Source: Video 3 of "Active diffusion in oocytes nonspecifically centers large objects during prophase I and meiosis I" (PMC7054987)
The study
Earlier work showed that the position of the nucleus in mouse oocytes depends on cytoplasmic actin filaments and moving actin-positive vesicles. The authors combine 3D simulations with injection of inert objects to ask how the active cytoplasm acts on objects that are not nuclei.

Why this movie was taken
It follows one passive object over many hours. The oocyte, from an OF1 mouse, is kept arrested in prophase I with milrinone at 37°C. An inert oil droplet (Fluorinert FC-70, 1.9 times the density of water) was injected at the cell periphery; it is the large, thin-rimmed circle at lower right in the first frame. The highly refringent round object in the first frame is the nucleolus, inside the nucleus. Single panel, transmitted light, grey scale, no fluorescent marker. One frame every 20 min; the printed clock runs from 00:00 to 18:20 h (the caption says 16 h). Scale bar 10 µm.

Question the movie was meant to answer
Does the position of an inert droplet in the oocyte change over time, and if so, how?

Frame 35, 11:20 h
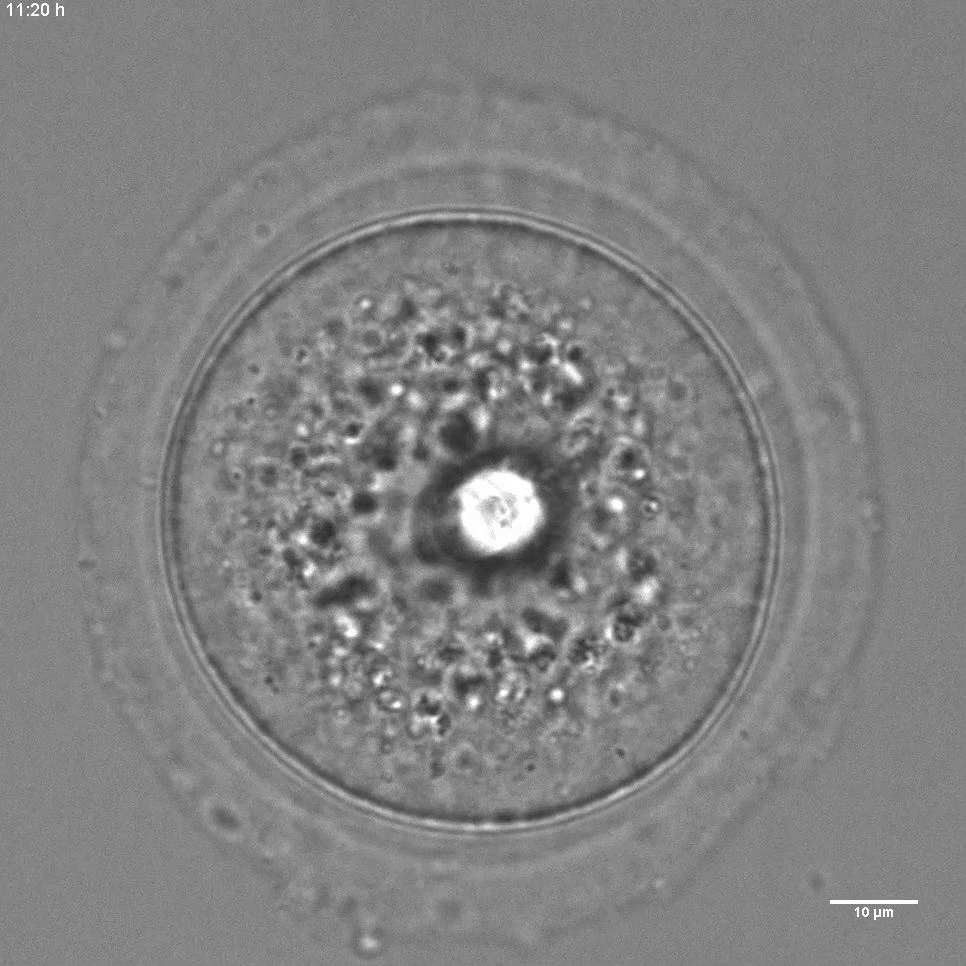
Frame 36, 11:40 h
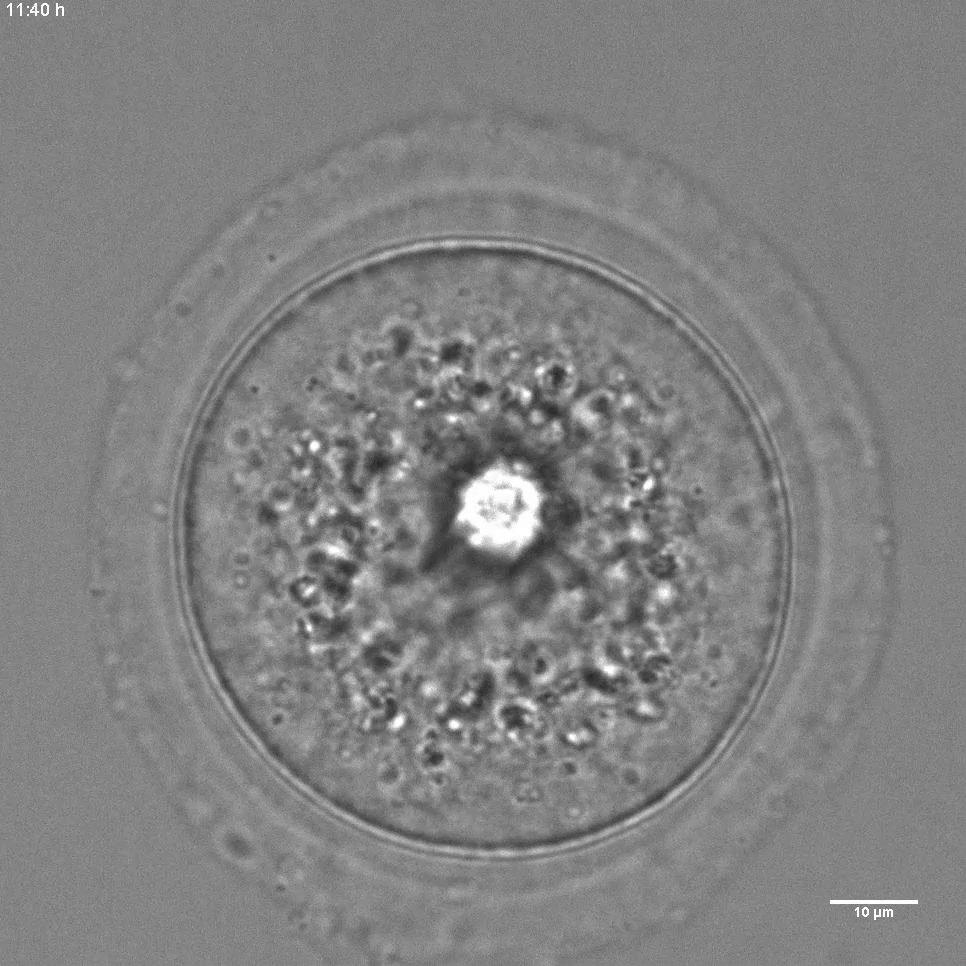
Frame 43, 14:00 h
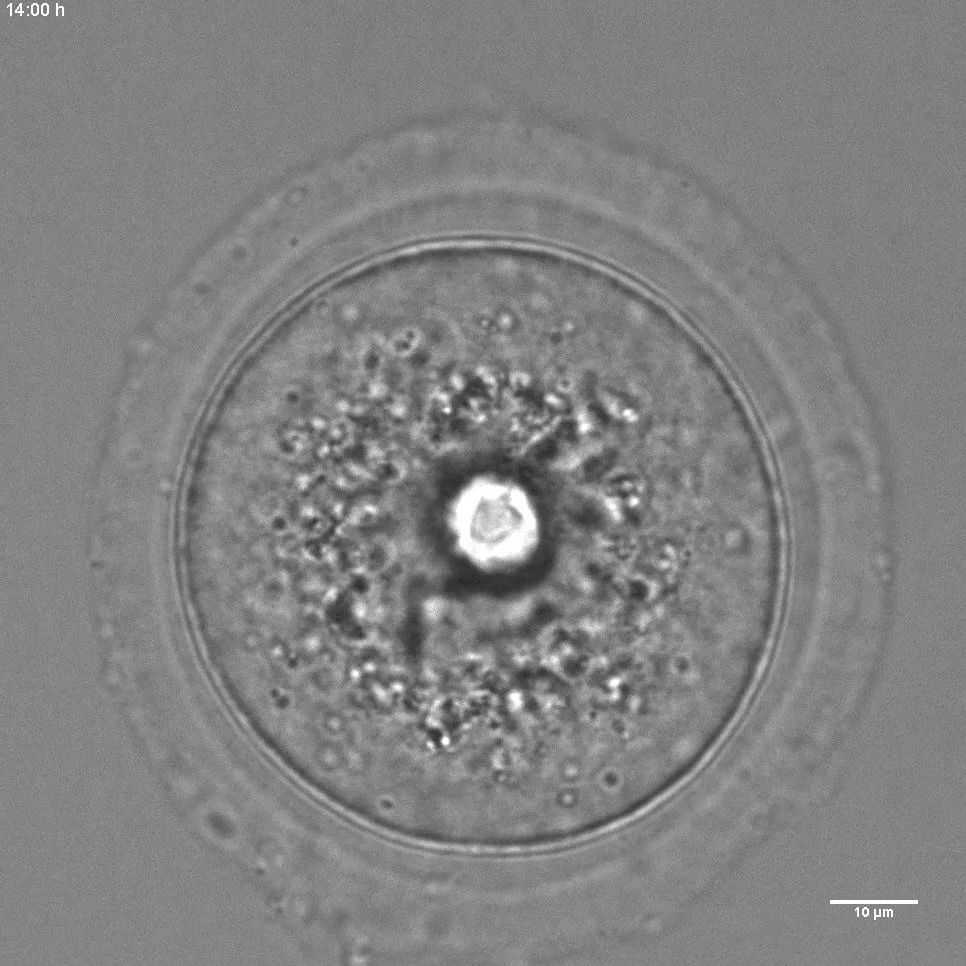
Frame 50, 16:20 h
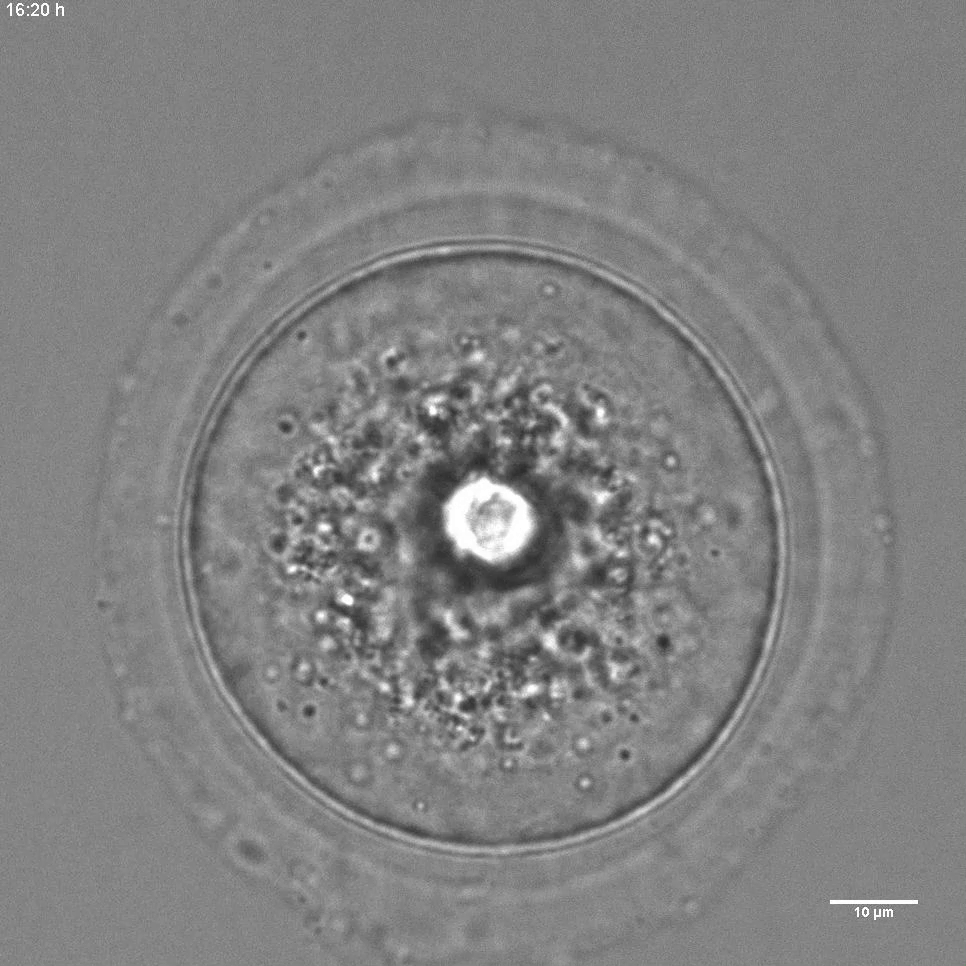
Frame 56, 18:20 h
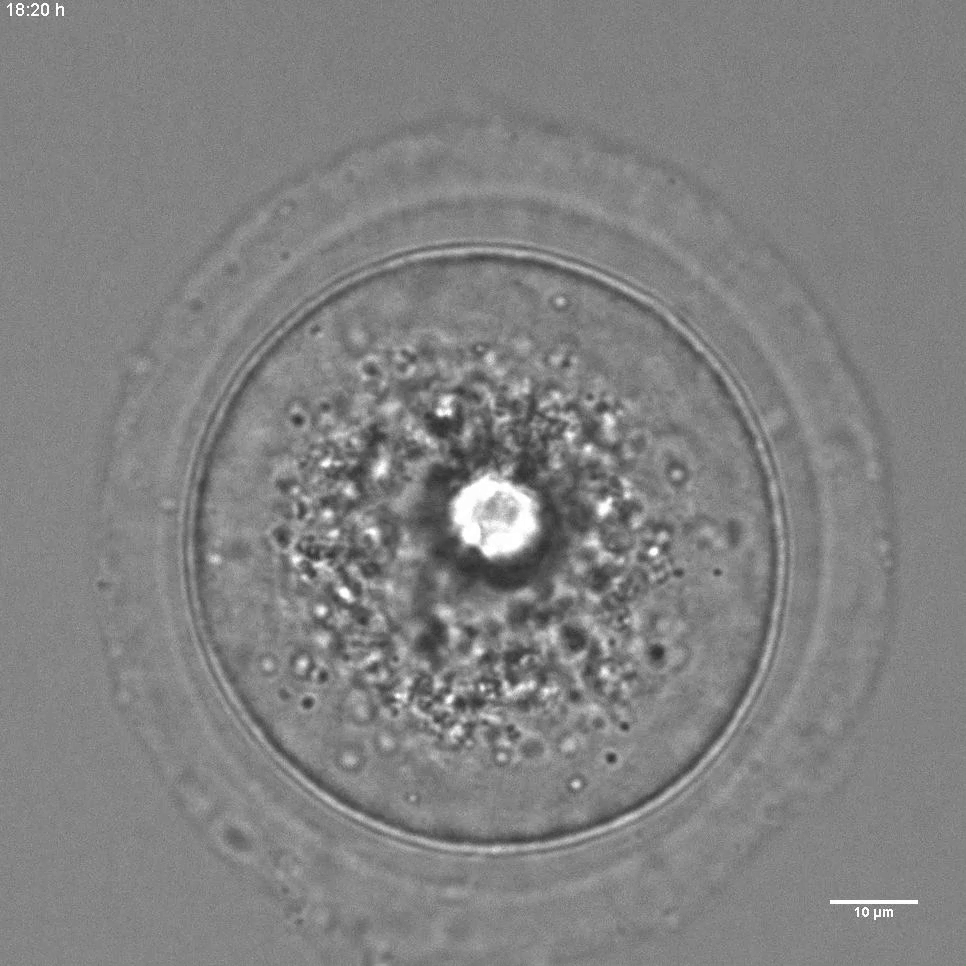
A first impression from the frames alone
Cytoplasmic stirring fades and almost stops while the oocyte still looks intact. Seen: the granule pattern is renewed in every 20 min interval until about frame 38, is partly retained from frame 40, and is mostly traceable from frame 46, with vesicles keeping their neighbours for about 2 h at the end. The cell edge stays smooth, without blebbing or lysis. Known: stirring in these oocytes depends on actin and myosin V and needs ATP. Inference: actin-vesicle activity, energy supply or cytoplasmic fluidity changed gradually, and solidification without rupture is possible. The background does not predict this, and it limits what the final stable position can show.

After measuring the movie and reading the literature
An egg cell's stirred interior freezes after hours
In this one film of a mouse egg cell, the mixing that renews the grain pattern within 20 minutes for the first 13 hours dies away by about 15 hours and does not return before the film ends; the oil droplet stops wandering too, for a reason the film cannot show.

What cannot be tested comes first: the files hold one undrugged prophase oocyte filmed over hours, and nothing that reports actin, ATP or stiffness. The freeze is measured in 1 of 1; its cause is inferred.

A prophase mouse oocyte mixes its own contents. The paper attributes this to actin and myosin-driven vesicles and uses it to explain why an inert droplet drifts inward. The first reader thought the mixing nearly stops late in Video 3. It does. Aligned frame by frame, the granule pattern is wholly renewed within 20 min for 13 h (correlation 0.06-0.13, chance 0.07). From frame 40 it is kept: 0.63 at frame 45, 0.85 near the end, 0.60 even over two hours. Focus is not the reason, since early frames with a matching zona had renewed granules. The droplet agrees: steps of about 2.5-2.8 um per 20 min fall to 0.65 um at frames 36-39 and 0.25 um after, with the zona as an independent reference.

The early steps fit the paper's diffusion coefficient, the late ones its cytochalasin D data (extrapolated). Actin-depleted V5 and V8 keep their pattern by the same measure, and V4 loses it. Late Video 3 resembles V5, with coarse granules and a clear cortex; the crowding starts hours before the freeze.

Two results weaken an actin explanation. Undrugged V7, in meiosis I, keeps part of its pattern (0.3-0.5 at 20 min, not shading) and reaches 0.46 over two hours around polar-body extrusion before falling back to 0.10. So a healthy-looking, dividing oocyte can be briefly still. And V8, already without actin, grows stiller over 18 h. Lost active forcing remains likeliest (0.5); solidification (0.3) and a quiet phase (0.1) stay open. Extra granules with retarded streaming were induced in mouse oocytes by Txnip RNAi or lactate (PMC3747264), which makes metabolic decline plausible.

I found no mention in the paper. Fig. 2A ends before the event, Fig. 2C runs past it, and Fig. 6A-B pool by distance or by fit, where it would not show. Fig. S2B shows one more droplet that goes flat after about 680 min, but many in Fig. 2C do not.

The consequence is narrow. Centring here happened in the active period and is not challenged. In this one oocyte, the position held over the last five hours (about 3-4 um off centre, moving slightly outward) should not be read as an active steady state. Deciding the cause needs fast vesicle imaging after 14 h, F-actin and ATP reporters, bead rheology, milrinone wash-out and more oocytes.

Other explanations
(a) Solidification or jamming with motors still active: 0.3. For: granules crowd before the freeze, V8 stiffens without actin. Against: no step in radius; no mechanical test. Overlaps with energy loss or acidification.
(b) Controlled, reversible quiet phase, as V7 shows around polar-body extrusion: 0.1. For: V7. Against: V3 is held in prophase, shows no division and does not recover within about 4 h of film; longer recovery not excluded.
(c) Normal course of any prophase oocyte held in milrinone: about 0.1, overlapping with (b). Fig. S2B flattens after about 680 min; but many of 22 lines in Fig. 2C still fluctuate late.
(d) Focus/plane artefact: below 0.03 (zona control, flat contrast; two-reference droplet track).
(e) Dense droplet resting on the cell floor: below 0.1 as sole cause; does not still the granules. Its height was not measured.
(f) Confinement at the centre: below 0.05; the droplet took 1-3 um steps while already 2-5 um from the centre (frames 24-36).
(a), (b) and (c) are not exclusive with the setting of culture decline.

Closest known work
Nearest opened: PMC3747264 (passages). Mouse oocytes after Txnip RNAi, or in five-fold lactate, form more granules and show retarded streaming in 16 h time-lapse. Same: granule formation with slowed motion. Different: induced, maturing oocytes, no correlation or tracer reported in the passages read.
PMC7054987 (source, opened): Cyto D stops droplets and (in its films) granules. Same end state; here undrugged and late.
PMC8977058 (opened in passages): Cyto D disrupts the cytoplasmic actin of prophase oocytes; no spontaneous late arrest found there.
PMC4850707 (abstract only): dormant cells turn solid-like by acidification. PMC5688094 (abstract only): Drosophila oocyte motion, method analogue.
Left as new: one undrugged prophase mouse oocyte in which the loss of mixing is timed and measured, with an inert droplet stopping in the same window.

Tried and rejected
Withdrawn from the first version: that V7 shows absence of the pattern and that its values may be static shading; a check rules shading out and a check shows a transient rise. First correlation script gave no output, replaced by a check. Rejected: duplicate frames, focus/stage, local freezing, error of the fitted cell centre as the source of early droplet steps (zona reference agrees). Not claimed: inner-before-outer order (low outer contrast) and volume loss (focus changes the edge). V8's mask has a raised null (0.08-0.26), so its low values are not used and its rise is read with care. No open paper found on spontaneous late arrest in 9 searches; title/abstract search only.

